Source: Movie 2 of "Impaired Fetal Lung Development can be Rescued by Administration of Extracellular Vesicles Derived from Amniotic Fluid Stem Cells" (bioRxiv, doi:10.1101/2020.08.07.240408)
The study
The authors collect extracellular vesicles (EVs) released by rat amniotic fluid stem cells (AFSCs), add them to models of underdeveloped fetal lung, including cultured explants and cells from rat fetuses whose mothers received nitrofen, and test what the EVs and their RNA cargo do.

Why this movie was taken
It is one of several live-tracking movies of labelled EV cargo. Primary lung epithelial cells, isolated from E14.5 rat fetal lungs, are filmed in culture with small AFSC-EVs (mean size about 140 nm). Red is EV RNA labelled with the Exo-Glow dye; blue is DAPI in the nuclei of the cells. The grey background is probably the transmitted-light image. Single panel. The text does not say whether these cells come from control or nitrofen-exposed fetuses. Frame interval, total duration and scale are not given. Companion movies show labelled EV protein, larger AFSC-EVs, and EVs from another stem cell type.

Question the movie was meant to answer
Where is the labelled EV RNA relative to the lung epithelial cells, and does this change over time?

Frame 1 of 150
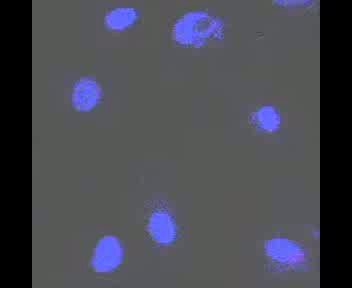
Primary epithelial cells from the E14.5 rat lung, a stage when the airway tree is still branching, are being offered small vesicles released by amniotic fluid stem cells. EVs of about 140 nm carry RNA and protein inside a lipid membrane. In other cell types, recipient cells mostly take up such vesicles by endocytosis (PMC11648447). How much cargo then reaches the cytosol, where microRNAs could alter translation, is disputed: estimates run from about a quarter of the internalised cargo (PMC11648447) to no detectable release (PMC13171887). The Exo-Glow signal tests the first step, whether EV RNA comes to lie on or in these cells, but not whether it is released or functional.

At the start, the epithelial cells are sparse and carry almost no detectable EV RNA, although faint signal would be lost in this coarsely compressed first frame. DAPI shows seven well-separated, mostly oval nuclei and part of an eighth, none with condensed mitotic chromosomes. One nucleus is interrupted by a round, DAPI-poor area, perhaps a vacuole pressing on it, or an early sign of stress. The only likely Exo-Glow signal is a faint, diffuse patch at the edge of one nucleus, possibly an early vesicle cluster. Because the cell borders cannot be seen, that RNA could be inside the cell, on its surface, or above or below the nucleus.

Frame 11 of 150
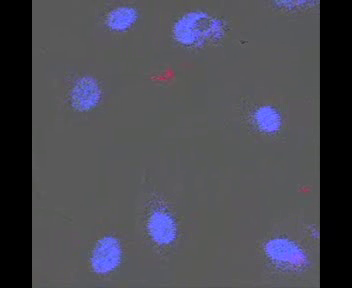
EV RNA is now collecting in the space between nuclei, probably because vesicles are being captured as clusters. Exo-Glow signal appears below the nucleus with the DAPI-poor area, first as a faint patch, then as a brighter, elongated cluster just beside it. This cluster then holds its place while the first patch fades, and a small second cluster appears far from it, above the lower-right cell.

Single 140 nm vesicles are too small to resolve, and free ones would diffuse rapidly. A stationary patch more than half a nucleus long therefore suggests many vesicles held together, perhaps on a cell's outlying membrane or in its peripheral endosomes. Vesicle or dye aggregates that settled onto the dish would look similar, and without cell borders the movie cannot separate these.

The earlier patch at the nuclear edge persists, which makes real, attached EV RNA more likely there. The nuclei stay in place and keep their shapes, so the cells show no visible response yet.

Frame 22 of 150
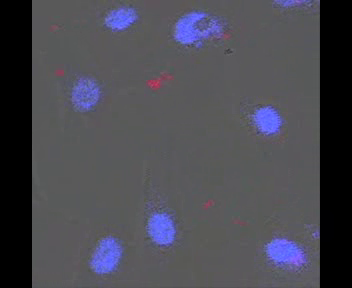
EV RNA now shows two behaviours: some clusters stay anchored while others travel. The small cluster seen earlier above the lower-right cell was in transit: similar signal crosses about three nuclear lengths toward the lower-central cell in roughly ten frames, apparently the same cluster, and slows beside that cell at the end. Another appears beside the nucleus with the DAPI-poor area and reaches its edge. More clusters turn up near the left-hand cells.

Endosomes carried along microtubules could move like this, as could vesicles on cell surfaces. However, the travelling cluster crosses the space between separate cells, heading roughly the way a dark particle does, so flow in the medium is at least as likely. The particle moves several times more slowly, so if flow carries both, they probably lie at different heights above the dish. Arrival at a nucleus is therefore not yet evidence of uptake.

The large cluster behaves differently, staying between the cells while its RNA signal shifts to the end away from the DAPI-poor nucleus and compacts. Vesicles may be coalescing or sorting within a cell's periphery, though a loosely attached aggregate could also rearrange. The nuclear-edge patch persists, which fits stable attachment or uptake, and a weak signal starts to show on the partial nucleus at the upper edge.

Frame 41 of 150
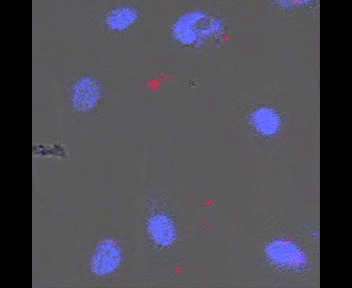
The cells' surroundings are now retaining EV RNA against the drift, which strengthens the case for attachment. The clusters at the edge of the DAPI-poor nucleus and near the lower-central cell, both moving earlier, now hold their places, as does the large cluster. Meanwhile the dark particle keeps drifting past, although it may lie higher or lower in the medium.

Other EV RNA still behaves as if free: the two clusters near the left-hand cells shift away from them and are lost, and a new one passes below the lower-central nucleus in the same direction.

Probably some vesicles stick to cell membranes, and some may already be in endosomes; sticking to the dish would look the same. The lower-right nucleus is the best candidate for uptake: its original patch persists, and a second signal along its upper rim grows steadily through the interval. The partial nucleus at the upper edge gains signal at the same time, so more than one cell is accumulating EV RNA. Faint signal at the lower-left nucleus has only just appeared, so it may not last. The nuclei show no clear response.

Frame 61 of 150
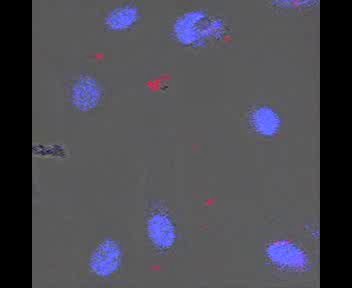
EV RNA is being caught stepwise: clusters drift in, and some stop while others pass. The cluster below the lower-central nucleus slips farther along early in the interval, then holds its place. Later, another arrives between the two upper-left nuclei, travelling the same way, and barely moves at the end. The clusters below the left-hand nucleus and beside the lower-left one keep going and are lost. Such abrupt stops suggest adhesion, probably to cell membranes, although bare dish could also hold them.

At the lower-right nucleus, the RNA along the upper rim now persists as a thin, strengthening arc, while the original patch remains but is fainter. Vesicles in perinuclear endosomes could follow the nuclear contour like this, but so could vesicles on the overlying membrane. The partial nucleus at the upper edge also keeps its signal. By contrast, the faint signal at the lower-left nucleus moves on past that nucleus at the pace of the drifting clusters, so it was probably a passing cluster and not uptake.

The large cluster stays put as the dark particle drifts up to it, which supports firm anchorage. The nuclei show no clear response.

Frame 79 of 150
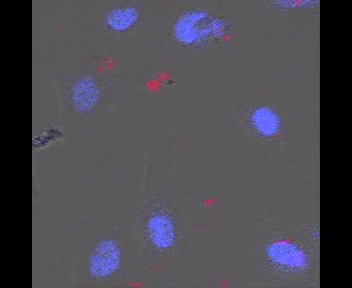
EV RNA is now building up and rearranging where it was caught more than it is travelling. The lower-right nucleus shows this best: the arc along its upper rim roughly doubles in signal and strengthens at one end while its DAPI stays constant, so accumulation on or in this cell looks more likely than a focus change. Its original patch persists. The partial nucleus at the upper edge also gains signal, and a small, faint spot now stays at the margin of the right-hand nucleus.

The cluster between the two upper-left nuclei stays compact at first, then stretches toward the left-hand cell and opens into a wider, dimmer group with gaps. Its vesicles may be spreading along a membrane or separating among endosomes, though a loose aggregate unfolding or turning could look the same. The large cluster remains anchored while its second lobe, toward the DAPI-poor nucleus, becomes more distinct.

A faint signal also appears at the lower edge of the lower-central nucleus late on, and two clusters emerge near the field's lower edge.

The dark particle moves a little away from the large cluster and returns, so steady flow alone cannot explain its motion. The nuclei show no clear response.

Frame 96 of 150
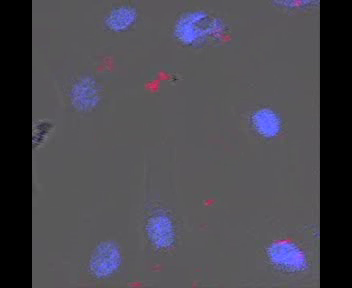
The cells and their surroundings are now mostly holding EV RNA already caught, with only modest gains. At the lower-right nucleus the upper-rim arc brightens further, and the diffuse side patch gives way to a compact, brighter spot at the nuclear edge. Vesicles may be gathering in one endosome or at one membrane site, although a newly caught cluster or a slight focus change could also explain it. The faint Exo-Glow signal under the lower-central nucleus lasts through the interval, so it now looks like real attachment or uptake, and the upper-edge nucleus gains a little more. At the DAPI-poor nucleus, weak signal beside the anchored cluster becomes clearer over the nuclear edge. Vesicles or perinuclear endosomes above or below the nucleus could explain this, so it does not show RNA entering it.

The large cluster narrows at the waist between its two lobes but does not separate, as if two vesicle groups are pulling apart or the aggregate is turning. The cluster between the upper-left nuclei stays put but dims, perhaps through dispersal, bleaching or a focus change. At the lower edge one cluster disappears early and another appears late, while a faint one drifts through the open space below the right-hand nucleus, so some RNA is still loose. The nuclei barely move and none divides, so no clear cell response is visible.

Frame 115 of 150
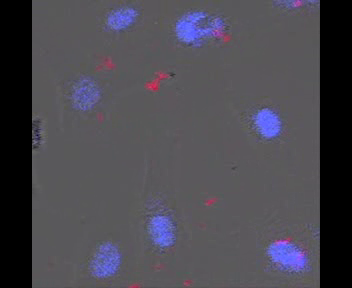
The DAPI-poor nucleus now gains EV RNA quickly: weak signal over its edge becomes a distinct streak joined to the anchored cluster within about ten frames, then holds. Its overlapping signal roughly doubles while the DAPI beneath stays about as bright, so a focus change alone is unlikely. No cluster is seen drifting in, so the RNA may have moved from the neighbouring cluster over or into the cell, or collected from vesicles too few to see. Surface attachment remains possible.

Elsewhere the cells mostly keep what they hold. At the lower-right nucleus the arc persists and the side spot brightens. One cluster at the lower edge slips a short way early on and then stops, another abrupt arrest that fits adhesion to cell membrane or dish. A faint cluster appears beside the left-hand nucleus late on. It seems to be one glimpsed a few frames earlier farther from that cell, moving the same way as a small dark particle, so passive drift probably still delivers the vesicles.

The cluster between the upper-left nuclei brightens and closes its gaps again, so bleaching or lasting dispersal now look less likely than turning or a focus change. The large cluster's lobes remain joined although one thins, which argues against vesicle groups separating. The nuclei still show no clear response.

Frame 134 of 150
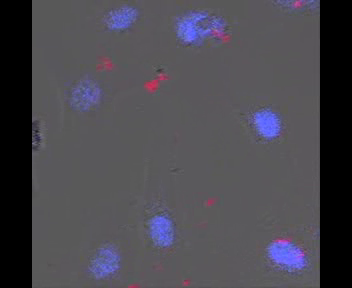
Most of the EV RNA around these cells is now firmly held, and capture has almost stopped. A small dark particle gives a useful comparison: it glides steadily about two nuclear lengths through the open space above the lower-central nucleus, so the medium still seems to carry loose material, yet nearly every Exo-Glow cluster keeps its place. The exceptions are the faint cluster beside the left-hand nucleus, which is lost early, and another that slips past the upper-left nucleus; both were passing rather than captured.

The lower-right nucleus keeps both its rim arc and side spot at a steady level, and signal persists at the DAPI-poor and lower-central nuclei. Only the partial nucleus at the upper edge clearly gains signal. Such lasting association fits endosomes held near the nucleus, but membrane-bound vesicles would look the same.

At the large cluster, the neighbouring dark particle jitters beside the smaller lobe, then passes across it to the other side, while the main lobe stays put. The smaller lobe looks more compact as the particle crosses, probably because the particle masks part of it. The nuclei show no clear response.

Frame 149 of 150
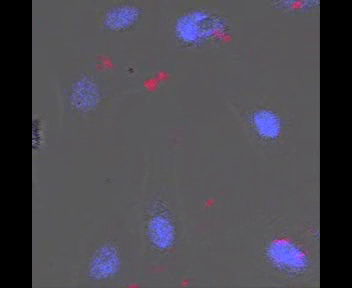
The cells and their surroundings end the movie holding nearly all the EV RNA they have caught, with no new cluster seen to arrive. One cell still accumulates: Exo-Glow signal on the partial nucleus at the upper edge keeps brightening while its visible DAPI area hardly changes, so growth of this RNA pool has not stopped everywhere. The dark particle beside the large cluster moves off toward the left-hand cell, while the smaller one glides past the lower-central cell the same way. The cluster stays behind, so its anchorage is real. The smaller lobe looks fuller afterwards, perhaps only because the particle no longer masks it.

Faint paired lines run from the lower-central nucleus into the open space, probably the margins of a long, flat cell. If so, clusters far from nuclei may lie on thin cytoplasm rather than bare dish.

DAPI is now clearly weaker than at the start in the left-hand and lower-left nuclei but not in the right-hand or lower-right ones. Uneven focus or bleaching could do this, so it is not good evidence of a response to the EVs.

Overall, EV RNA went from almost absent to persistent clusters near several nuclei and between cells. This fits progressive capture and possible endocytosis, but shows neither RNA inside nuclei nor a cell response.

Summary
Amniotic fluid stem cell EVs carry RNA that must first be captured by a recipient cell, usually before endocytosis; only escape into the cytosol would let it act. Times are frame numbers because the interval is unknown. At frame 1 the fetal lung epithelial cells carried almost no detectable EV RNA, only a faint patch at the lower-right nucleus. By frames 11–22 a large Exo-Glow cluster was anchored between cells, while smaller ones drifted, probably carried by the medium. From about 22 to 79 several drifting clusters stopped abruptly, which fits adhesion, and RNA built up as an arc along the lower-right nucleus, roughly doubling between 61 and 79. Around 80–100 that cell's diffuse side patch gave way to a compact spot. Between about 96 and 109 the DAPI-poor nucleus gained a distinct streak over its edge. After about 115 the signal mostly levelled off, except at the partial nucleus on the upper edge, where it nearly doubled by 145. Loose particles still moved past. The nuclei stayed almost in place and none divided, so no cell response was visible.

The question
The movie answers this partly. EV RNA does change its distribution over time: it is almost absent at frame 1, sparse and partly mobile at 22, and held beside several nuclei and in the spaces between them at 79, 115 and 149. The lower-right, DAPI-poor and upper-edge nuclei show the strongest and most persistent association; the lower-central and right-hand nuclei keep only faint spots at their edges. A faint signal at the lower-left nucleus was a cluster passing by. Whether the RNA is inside the cells remains unresolved, because cell borders are mostly invisible and overlap with DAPI could mean RNA above or below a nucleus. Nuclear entry is not shown. Without a dye-only control, which labelling studies call essential (PMC13145352), the Exo-Glow signal could also include dye aggregates; the companion movies viewed all use labelled EVs and do not fill this gap.

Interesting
1. Capture differs between neighbours: the lower-right, DAPI-poor and upper-edge nuclei gain RNA, while the lower-left, left-hand and upper-left nuclei end without clear signal over them. Cells may differ in surface receptors, endocytosis or health; the DAPI-poor cell could be stressed. Local delivery by flow could also differ. The difference is fairly clear, its cause is not, and chance is plausible with so few cells. Test with many cells, annexin V and endocytosis inhibitors.

2. Large EV RNA clusters persist far from nuclei, including the two-lobed one from frame 22 to 149. Similar off-nucleus clusters appear in the companion movies of larger AFSC-EVs and of EVs from the other stem cells, so this is not special to small AFSC-EVs. Thin cell margins may capture vesicles there, but dish adhesion is possible. Anchorage is fairly certain, location is not. Test with a membrane dye, z-stacks and cell-free dishes.

3. Granular DAPI signal lies beside the lower-central nucleus throughout. Similar haze borders nuclei in the companion RNA movies, so it is probably not damage peculiar to this cell. It could be mitochondrial DNA, dye in the cytoplasm, microbial DNA or out-of-focus nuclear light. Its presence is fairly certain, its identity very uncertain. Test with mitochondrial and lamin markers, a viability dye and mycoplasma PCR.

